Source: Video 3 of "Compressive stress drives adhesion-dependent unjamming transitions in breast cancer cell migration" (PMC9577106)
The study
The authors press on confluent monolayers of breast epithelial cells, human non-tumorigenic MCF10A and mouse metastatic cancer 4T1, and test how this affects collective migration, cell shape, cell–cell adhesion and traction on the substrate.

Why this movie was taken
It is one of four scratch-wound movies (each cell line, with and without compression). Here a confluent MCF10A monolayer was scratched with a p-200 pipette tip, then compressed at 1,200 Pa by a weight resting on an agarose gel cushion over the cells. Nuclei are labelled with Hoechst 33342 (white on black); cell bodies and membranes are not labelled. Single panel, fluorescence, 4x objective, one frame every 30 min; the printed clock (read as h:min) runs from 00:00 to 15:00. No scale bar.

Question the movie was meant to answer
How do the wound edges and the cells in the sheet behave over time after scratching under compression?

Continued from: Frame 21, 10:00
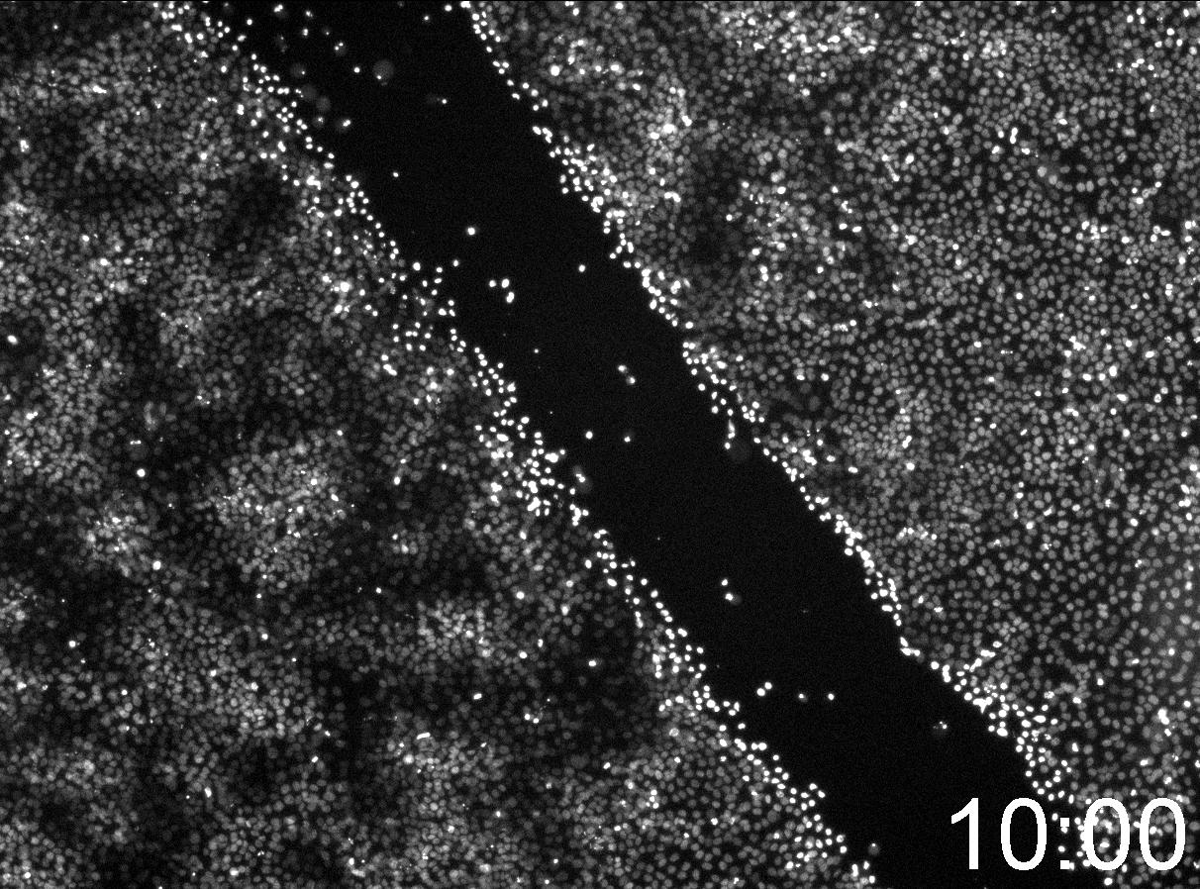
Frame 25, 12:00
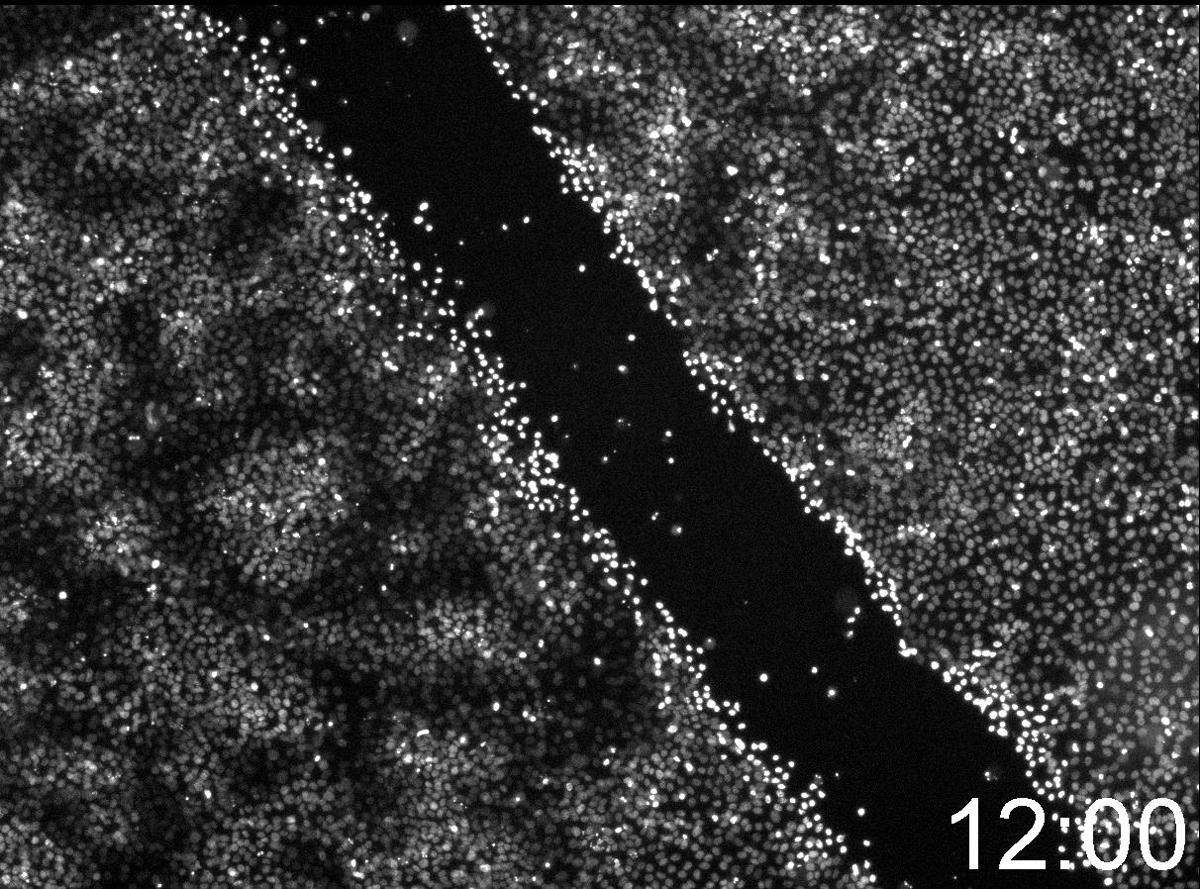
The MCF10A sheet stays arrested at twelve hours: both margins keep their outline, and the short row of speckled nuclei behind the less ragged one has barely changed. Such fixed neighbour relations fit a jammed sheet or one unable to turn contractility and protrusion into movement, but Hoechst cannot tell restrained living cells from badly injured ones.

The movement is again confined to loose cells. A pair of bright nuclei slides along the less ragged margin toward its notch beside a large pale halo, covering most of the distance by 11:00 and nearly stopping by 12:00. Over the same time another bright clump with a halo slides the opposite way along the ragged margin. Opposed paths on the two sides suggest fluid circulating in the wound, with the first clump, partly out of focus, slowing as it lodges; the edge cells they pass do not move. The haze over the far tissue briefly spreads into the empty gap at 11:00, then withdraws, confirming out-of-focus light rather than dye uptake. Both anchored nuclei still hold their places among the passing cells, so the substrate has not shifted.

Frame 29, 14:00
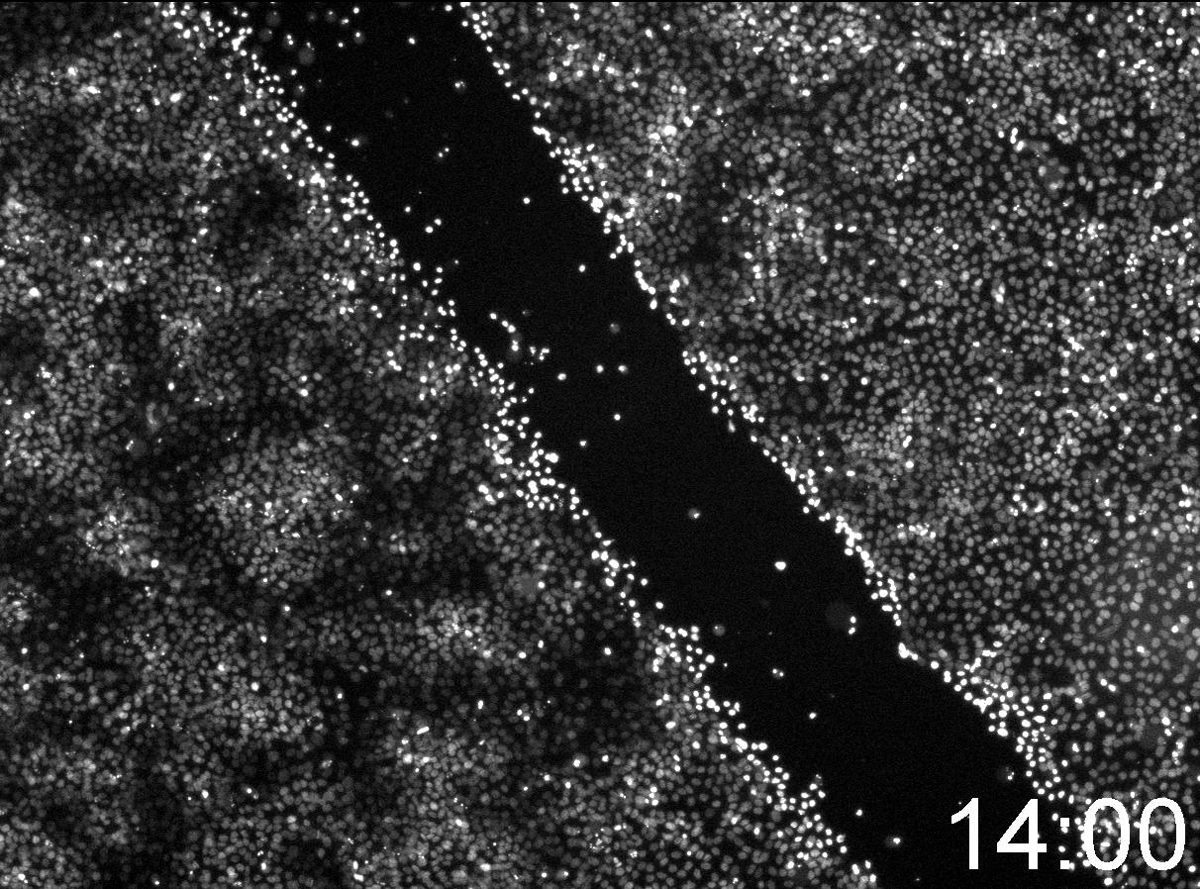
The MCF10A sheet remains arrested at fourteen hours. Nuclei along the less ragged margin keep almost the same arrangement, and the row of speckled nuclei behind them still holds, so late recovery of migration looks increasingly unlikely under this load. Hoechst still cannot separate mechanical restraint from injury.

The loose clump that slowed near the notch has stayed put since 12:30 as two nuclei beside their pale halo, after losing a third nucleus seen at 12:00. This strengthens the idea that it lodged there. Other cells keep travelling: a group enters one end of the wound at 13:00, crowds against the ragged margin by 13:30, then thins by 14:00, while another cluster collects farther along that margin. These cells were probably carried in, and their arrival is not advance by the front.

Some bright nuclei on the ragged rim come and go, so the earlier notes' unchanged rim there was too strict: it probably includes loose cells resting on or beside the true edge. Both anchored nuclei still hold.

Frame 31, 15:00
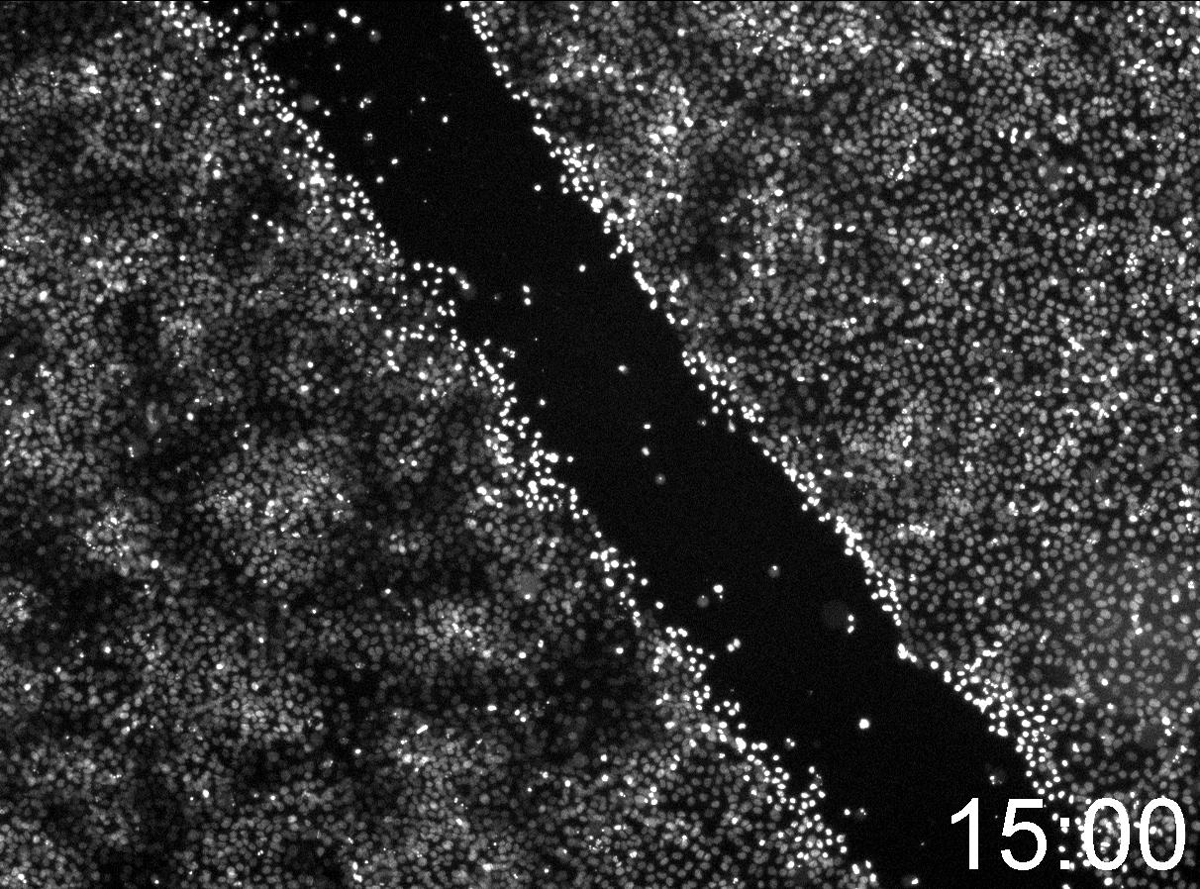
The MCF10A sheet reaches the printed 15:00 without ever starting to close its wound: both fronts hold the outline they had at 01:00 and the nuclei behind them keep their neighbours. Its uncompressed counterpart has almost closed a scratch by this time. That difference fits a 1,200 Pa load suppressing collective migration, but Hoechst cannot show whether protrusion, traction or viability failed.

The sheet also shows where the two opening frames belong. Fragmented nuclei that formed during the recording, absent at 01:00, lie in the same places here and at 00:00 and 00:30, so those frames were probably taken a few hours after this one. Real follow-up starts at 01:00, and the arrest probably lasts beyond 15:00.

A new shelf of nuclei on the ragged margin is not front advance. A chain of loose cells with a pale haze lies in the gap at 14:00, reaches the margin by 14:30 and appears to have slid along it by 15:00, while the edge nuclei beneath stay put. Meanwhile a bright nucleus in mid-wound travels the opposite way. Opposed paths again suggest circulating fluid, so the gel probably leaves the channel open. The clump lodged by the notch and both anchored nuclei do not move.

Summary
In an uncompressed epithelium, scratching frees edge cells to extend lamellipodia and pull cadherin-coupled followers into the gap. This MCF10A sheet under 1,200 Pa did not advance. From 01:00 to 15:00 both margins kept their outline, and interior nuclei kept their neighbours, with tissue typically shifting by less than a tenth of a nuclear diameter per two hours. Small, bright, probably damaged nuclei lined both cuts and were neither overtaken nor cleared. Deep in the less ragged side, condensed or fragmented nuclei accumulated. Loose nuclei in the wound rose from almost none at 01:00 to about 55 at 15:00, travelling in opposed directions as in circulating fluid; a clump lodged near the notch at about 12:30. Two anchored nuclei held throughout.

The 00:00 and 00:30 frames are almost certainly out of order. They share fragmented nuclei with 15:00 that are absent at 01:00, and resemble it as closely as late frames two to two and a half hours apart resemble each other. They are best read as later views, so the apparent clearing at 01:00 did not happen and the arrest probably lasts beyond 15:00.

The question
Under compression, neither wound edge advances and cells within the sheet barely rearrange. The usable record from 01:00 shows this clearly, with the anchored nuclei as fixed references. Apparent shelves on the ragged margin, as at 14:30–15:00, are probably loose cells arriving.

The paper's other movies sharpen this. Uncompressed MCF10A cells jostle from the start, clear much of their bright rim by about 03:00, halve their wound by about 09:30 and almost close it by 15:00. Compressed 4T1 cells close by about 10:00, so the load and gel do not stop every sheet. Compressed MCF10A spheroids elsewhere also show slower cells, 0.10 against 0.15 µm/min [PMC10350096]. Why these cells stop remains open: limited protrusion, jamming and declining viability all fit, since Hoechst shows neither lamellipodia, junctions nor traction. Scratch injury alone is less likely, because the uncompressed edge was injured too and recovered. Each movie is one field.

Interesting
1. Condensed or fragmented nuclei about double in the interior of the less ragged side, from 9% at 02:30 to 18% at 15:00. Bright nuclei are also common in the uncompressed sheet, which migrates, so scattered death alone need not explain arrest. Dye phototoxicity alone is unlikely if exposures matched, which is not stated. Confidence in the rise is moderate, because dimming and saturation affect the count. Caspase-3/7 and membrane-impermeant dyes with unloaded, unilluminated controls would test the cause.

2. The bright rim persists under load but largely clears within about three hours without it. In MDCK sheets, expelling dying cells needs neighbours' lamellipodia and contractile cables [PMC7810754]; load might block either, or the gel might obstruct extrusion. The difference is clear; the cause is a guess. Viability dye with actin imaging, then removing the load, would show whether clearance and migration recover.

3. Sharp and blurred patches on the ragged side are strong at 02:30 and weaker by 15:00. The sheet may be uneven in height, pressed unequally, and flattening slowly. Confidence is low, since focus drift could do this. Confocal stacks with beads in the gel would map height and local load.

